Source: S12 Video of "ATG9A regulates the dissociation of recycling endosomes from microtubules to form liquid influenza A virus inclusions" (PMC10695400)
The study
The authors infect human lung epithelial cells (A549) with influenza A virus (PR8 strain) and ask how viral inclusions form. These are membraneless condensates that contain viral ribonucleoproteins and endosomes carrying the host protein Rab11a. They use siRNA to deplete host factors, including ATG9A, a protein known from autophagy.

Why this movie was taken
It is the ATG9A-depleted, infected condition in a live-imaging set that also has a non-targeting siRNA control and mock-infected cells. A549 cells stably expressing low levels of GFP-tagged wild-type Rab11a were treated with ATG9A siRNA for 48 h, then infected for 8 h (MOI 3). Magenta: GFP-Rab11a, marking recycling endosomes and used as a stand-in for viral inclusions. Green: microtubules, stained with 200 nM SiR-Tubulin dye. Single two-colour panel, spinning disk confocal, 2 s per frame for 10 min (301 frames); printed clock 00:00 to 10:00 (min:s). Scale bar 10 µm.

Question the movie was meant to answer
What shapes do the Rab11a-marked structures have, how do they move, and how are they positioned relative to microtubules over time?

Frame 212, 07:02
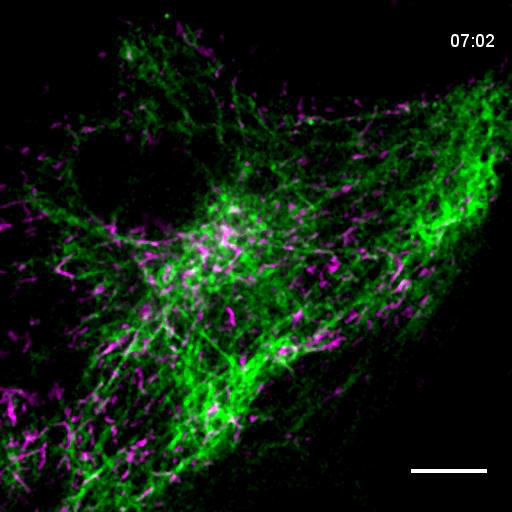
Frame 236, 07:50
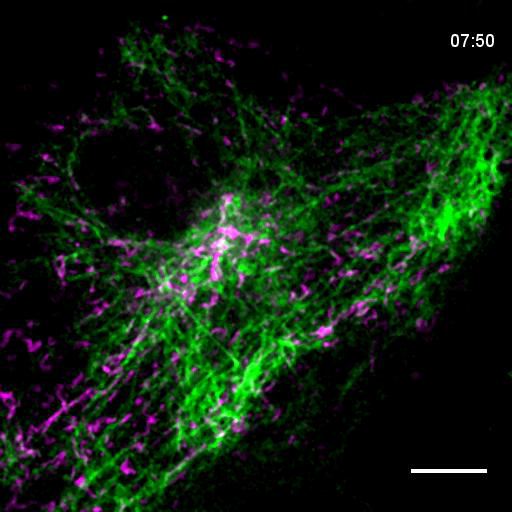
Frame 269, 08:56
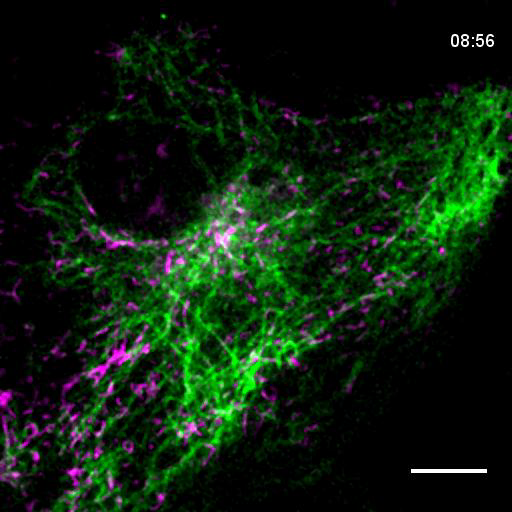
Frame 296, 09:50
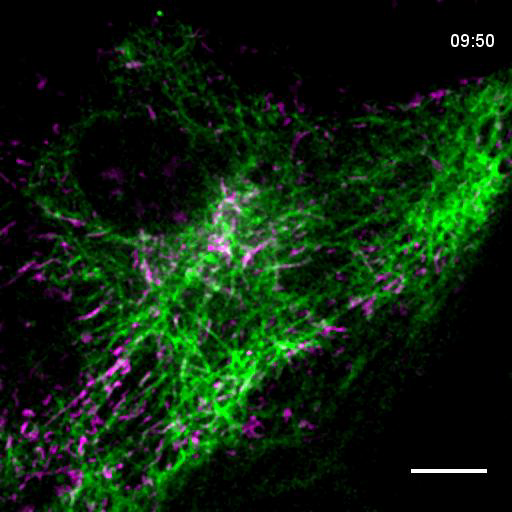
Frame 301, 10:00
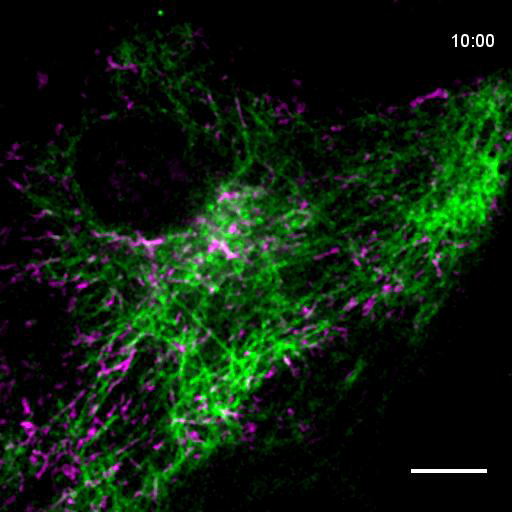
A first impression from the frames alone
One site on the fan keeps being occupied by Rab11a for over two minutes while the shape there changes. Seen: a bright Rab11a body lies at nearly the same place on the fan in most sampled frames from 07:42 to 10:00. It is a rod or lobed body at 07:42–08:16, a branched mass at 08:50–09:08, smaller at 09:24, a compact spot at 09:42 and a branched cluster at 10:00. The earlier notes treat these as separate jams. Inference: the site has memory even though its contents do not keep one form. Candidates are a fixed ER exit or ER contact site, a microtubule crossing or end, or a slow core that carriers join and leave. It could be where an inclusion would nucleate if ATG9A were present.

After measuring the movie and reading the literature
Rab11a membranes keep crowding one loose patch
In one infected cell depleted of ATG9A, Rab11a-marked membrane stayed in one loose patch about 2-3 µm wide for over two minutes while constantly changing shape, but uninfected cells also have places that stay favoured, so nothing shows that this patch is special to the virus or to ATG9A.

What could not be tested comes first: this movie has no ER, exit-site or ribonucleoprotein label and no photobleaching, so the cause of the site is open.

The observation stands, for one site in one cell. From 07:42 to 10:00, in all 70 frames, a Rab11a-marked body overlaps its own previous outline on the lower microtubule fan (median 0.77, minimum 0.36), while its thresholded area varies about six-fold. Rods bridge in at 262-267, a branched mass follows, then a ball beside parallel rods. The patch is the most densely filled place outside the perinuclear cluster in that window (70-74% against a fan median of 6%). It is a loose place: its centre wanders over 2-3 µm.

Several measurements speak against calling it special. Other fan positions have runs as long or longer, 17 of 360 fan boxes tie with it on a loose criterion, and signal persistence there is close to the fan median. The first reader's idea of a place with memory gets mixed support. After correcting drift, the densest fan position early in the movie lies 1.3 µm from the late one, but that used windows chosen afterwards. On fixed splits the return beats shifted maps in 3 of 6 and 2 of 5.

The controls narrow the claim further. With one mask rule, favoured places recur in 5 of 5 splits in the infected control, 5 of 5 in the ATG9A-depleted mock cell and, weakly, 3 of 5 in the control mock cell. I had first recorded no recurrence in the depleted mock; that is withdrawn. The infected control differs in having three to six times more persistent spots for its area, compact and steadier; by number this cell is near mock. Each condition is a single movie.

Ordinary uneven traffic on a stable microtubule array is therefore the leading reading (about 45%), with a slow core or docking site next (about 35%). A microtubule crossing lacks support from the tubulin signal.

The source paper reports tubulated and branched inclusions on microtubules after ATG9A loss, with shape, displacement and overlap measured, but maps no places in the figures and passages I read. The nearest paper I opened (PMC6456594) already describes ER exit sites as docking platforms with constant flux in and out. What is left as new is only that one such patch persists in one ATG9A-depleted cell. That ATG9A is not needed to choose the place remains an untested hypothesis.

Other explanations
1) Slow core or docking site that carriers join and leave, perhaps at ER or an ER exit site: about 35% (ER/ERES specifically about 15%). For: bridging rods, return of the place in some splits, known docking at Sec16 sites. Against: no ER label, peak moves 1.3 µm, mock cells also have recurring places. 2) Microtubule crossing, end or bundle neck: about 12%. For: rods lie along converging filaments; ends cause vesicle pauses in axons (abstract only). Against: tubulin there only 34th-44th percentile, no fixed crossing in window means. 3) One cluster of tubules that only deforms: about 6%. For: the outline never breaks. Against: rods appear to join; only bleaching could exclude it. 4) Drift, focus or display artefact: about 2%; drift is real but slow.

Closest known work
Nearest, opened: PMC6456594: Sec16-marked ER exit sites 'serve as docking platforms for vRNP accumulation. Here occurs a constant flux of material in and out', fission and fusion, FRAP half time 2.9 s. Same: a maintained place with changing contents. Differs: ATG9A present, vRNP/NP label, rounded bodies, identified ER exit sites. Source PMC10695400, opened: tubulated Rab11a on microtubules after ATG9A loss. Left as new: only a description that one such patch persists in one ATG9A-depleted cell. Not opened, abstracts only: PMC6946661 (infection slows Rab11A and increases its arrest), PMC5680169 (Rab11 and vRNP on tubulated ER), PMC7873188 (vesicles pause at microtubule ends).

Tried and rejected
Global phase correlation for drift was unreliable locally, replaced by chained local tubulin matching. Longest run at a fixed pixel did not single out the site. Loose box occupancy saturated. Recurrence p=0 in windows picked from the kymograph was discounted as post hoc. Absence of recurrence in S14 was withdrawn after a fairer mask. The first comparison of spot counts masked the perinuclear cluster only in S12; redone with the same mask rule in all movies. S13 first hit the perinuclear cluster; redone. S16 recurrence hit the image edge. Tubulin-dense crossing not supported by intensity.

